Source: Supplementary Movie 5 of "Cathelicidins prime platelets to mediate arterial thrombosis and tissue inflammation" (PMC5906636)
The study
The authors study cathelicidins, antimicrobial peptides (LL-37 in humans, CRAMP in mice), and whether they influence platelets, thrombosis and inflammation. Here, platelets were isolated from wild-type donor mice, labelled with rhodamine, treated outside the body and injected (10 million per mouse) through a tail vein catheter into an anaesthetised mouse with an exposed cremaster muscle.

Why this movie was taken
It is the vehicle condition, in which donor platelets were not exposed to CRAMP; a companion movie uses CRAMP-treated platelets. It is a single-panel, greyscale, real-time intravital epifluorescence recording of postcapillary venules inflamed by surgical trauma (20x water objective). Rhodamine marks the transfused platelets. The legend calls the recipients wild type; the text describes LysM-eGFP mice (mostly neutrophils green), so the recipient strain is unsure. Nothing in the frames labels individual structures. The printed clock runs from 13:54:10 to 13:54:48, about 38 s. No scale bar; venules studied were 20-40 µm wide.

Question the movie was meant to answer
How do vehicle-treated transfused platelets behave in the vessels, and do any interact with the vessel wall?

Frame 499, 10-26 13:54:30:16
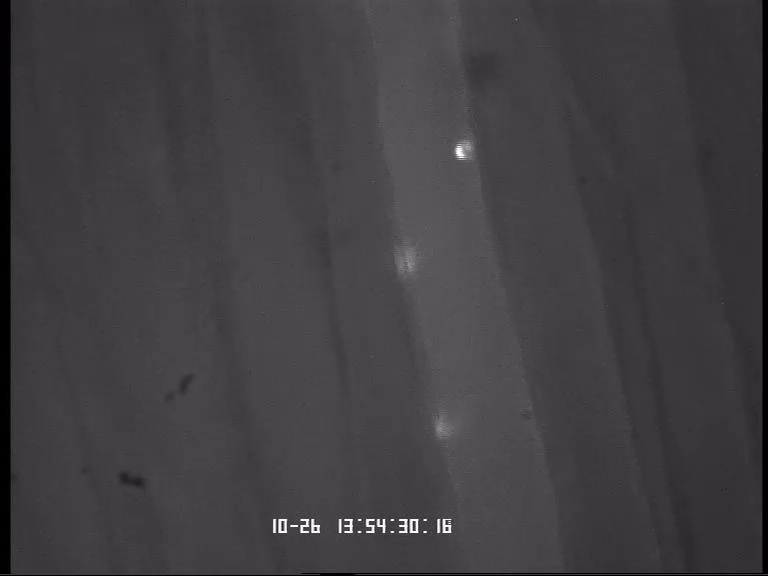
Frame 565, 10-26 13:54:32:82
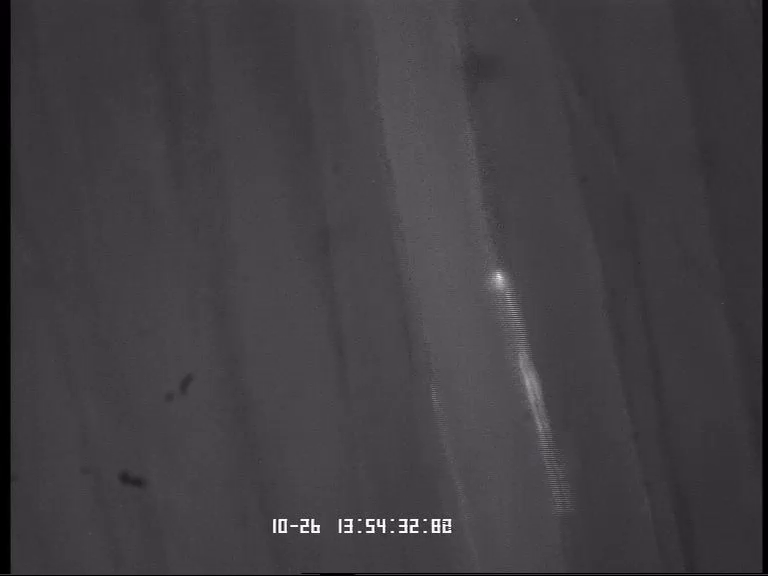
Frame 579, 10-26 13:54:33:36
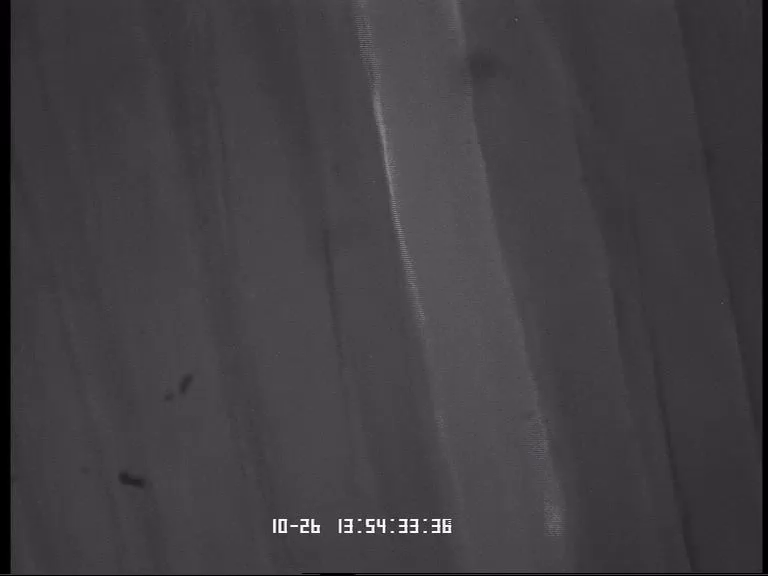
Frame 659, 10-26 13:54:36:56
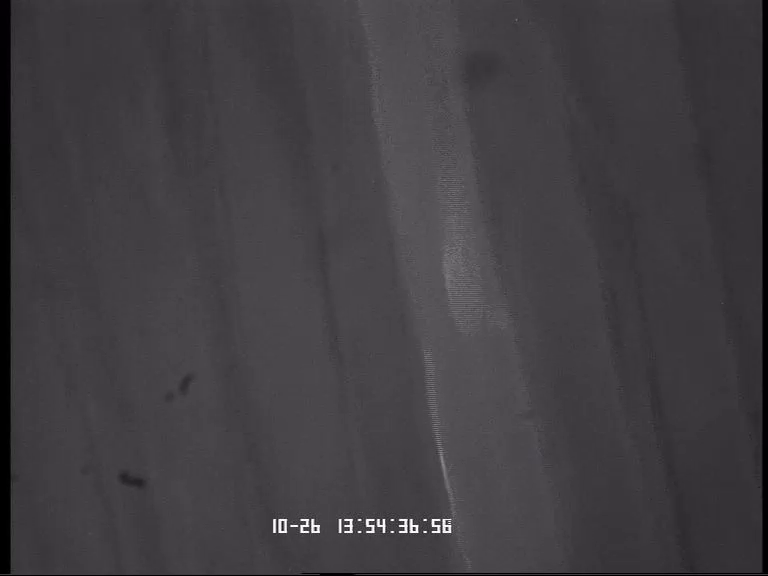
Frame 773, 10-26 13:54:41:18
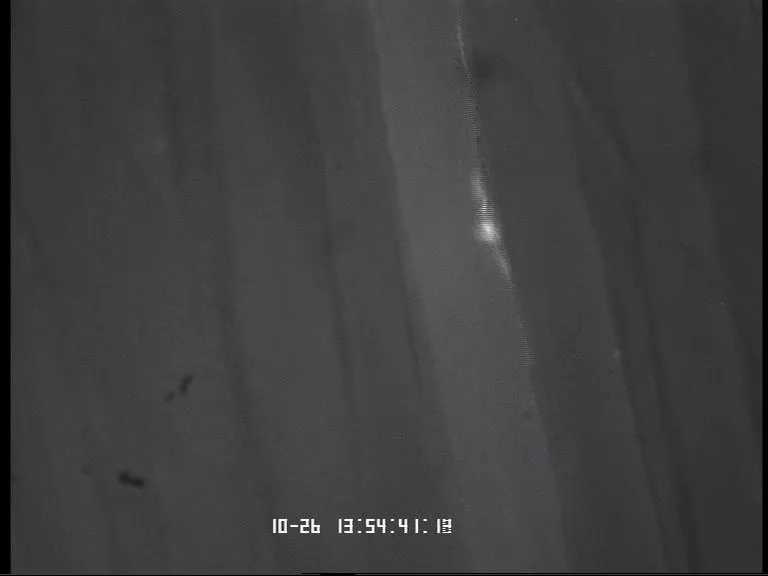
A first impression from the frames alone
One platelet-sized spot may stay in wall contact for longer than the 2.8 s taken as the maximum. Seen: a tiny, platelet-sized spot lies on this wall at about 34:08. One lies almost at the same place at 35:20, about a tenth of a vessel width away. A similar spot is about 1.4 widths downstream at 36:38, then only about 0.2 widths farther at 37:36. A still fainter dot may lie farther along the same wall at 38:42. Notes 17 and 18 treated these as separate events, and linked the 34:0 spot to a body that later moved on. If one spot accounts for the sheets from 35:20 to 37:36, its contact lasted at least about 2.2 s. If the 34:08 spot is also the same, it lasted at least 3.3 s, and the '2.8 s maximum' is wrong. Inference: a bare platelet, with low drag, could translocate slowly on few bonds (GPIbα or PSGL-1 to von Willebrand factor or P-selectin) while larger bodies roll past it. Spot identity across the sampled frames is not established.

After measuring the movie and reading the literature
Small spots crawl or pause along vein wall
The sightings thought to be one slow platelet are at least three different small spots; one of them probably travels along the wall for about two seconds at an ordinary speed, while another spot in a side vessel of the same movie stays in slow motion along its wall for over six seconds.

The first reader asked whether one platelet-sized spot stays on the venule wall from 34:08 to 37:36. It does not. A position-time plot of that wall and the frames themselves show at least three spots behind the five sightings.

Spot A is the 34:08 sighting; its site is empty for roughly 0.5 s before spot B appears. Spot B accounts for 35:20 and 36:38, so the reader was right to join those two. B pauses, then covers about three vessel widths in about 2.1 s. Spot C is the 37:36 sighting. It appears when B is already 120 pixels farther down, hardly moves, and is gone in about 0.6 s. I found no tracked spot for 38:42.

Several tests went against the reading or could not be run. B has a weak link at frames 637-641, where a larger body reaches it and both leave. The dim spot at 639 holds about a third of the larger body's light, so neither object is clearly identified there, and the odd frames are unavailable. I put one continuous B at 75%. C is less secure: its time-shifted control is weak. B is not unusually slow, because 6 of 22 wall tracks are slower, so the low-drag idea gains no support. Correlations for a shared flow phase rest on 5 or 6 steps and decide nothing.

The 2.8 s ceiling is still wrong, on one firm case and one probable. In a side vessel a spot moves steadily the opposite way for about 6.4 s; none of 330 time-shifted controls matched it. I withdrew a longer 8.2 s figure, because the spot is undetectable for 13 samples before that. A left-wall spot lasts about 3.5 s, with a dim stretch that cannot firmly exclude replacement. The CRAMP movie has contacts over 10 s, but with one vessel per treatment and larger bodies present I compare nothing.

Biologically this is ordinary platelet tethering and rolling. Contact and movement are seen; platelet identity is inferred from size; receptors and cause of release are untested.

The source paper counts platelets still for one 40 ms image as tethering and plots the percentage in Fig. 6a. Its supplementary figures and tables show nothing further on these contacts, and I found no dwell times. The nearest paper I opened, PMC3176312, already describes brief platelet contacts in cremaster venules. What is left as new is only the timing of a few contacts.

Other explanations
1. One spot explains all sightings: refuted, under 2%.
2. B is two objects, one carried off by the larger body at 637-639 and another seen from 639-643: about 25%. For: the larger body's interpolated position is at the 639 spot. Against: similar peak brightness before and after (30-34 and 25-35 grey levels) and a smooth later path.
3. B or C is a leukocyte or rhodamine-stained other cell, or out-of-focus light: about 20%. For: A is often diffuse (FWHM up to 22 px), and rhodamine 6G given in vivo stains all blood cells (PMC3176312). Against for B and C: narrow when sharp.
4. Fixed wall feature or tissue movement: under 2% for B and the side-vessel spot, which travel far more than the 4 px drift. C moves only 8 px, but it appears and vanishes within 0.6 s.
5. Noise or passing objects by chance: under 2% for B on either side of its gap; about 10% for C, whose time-shifted control is weak.
6. A shared slow flow phase rather than bonds: tested and not supported, but weakly. Simultaneous steps correlate at 0.34 (B with A's downstream part, 6 steps), 0.18 (B with a left-wall body, 6) and -0.47 (5 steps). Too few steps to exclude it.

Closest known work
Nearest: PMC3176312 (opened). Mouse cremaster postcapillary venules; short-term 'touching-down' platelet contacts with endothelium in controls, platelets 2.80 µm, and the rhodamine 6G warning. Same: tissue, vessel type, brief contacts. Differs: antibody label, saline or LPS rather than transfused platelets after surgical trauma. Left as new: only the numbers for a few individual contacts in this movie; no new phenomenon.
PMC1550823 (opened): rat liver venules; cells leaving before 30 s are called rollers, so contacts of seconds are expected. Differs: organ, species, sepsis.
PMC3665258 (opened): injected labelled platelets rolling in mouse arterioles. Differs: arterioles, skinfold chamber.
PMC4284388 (opened): review of GPIb-VWF translocation; lists Andre 2000 on stimulated veins (not opened).
PMC4396399 (opened): leukocyte rolling; lists Frenette 1998 on inflamed venules (not opened).

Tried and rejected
One spot for all sightings: rejected. 8.2 s for the side-vessel spot: withdrawn to 6.4 s, since 0 of 13 gap samples pass. My first control box (0 of 55) lay off the vessel and was replaced by time-shifted controls on the same path. At frames 633-637 my tracker locked onto the larger body, so B's place there comes from fits and fields. B slower than larger bodies: rejected. Shared flow phase: tested, inconclusive with 5-6 steps. Automatic ridge lists for dwell break long tracks and mix object types, so not used for vehicle versus CRAMP.

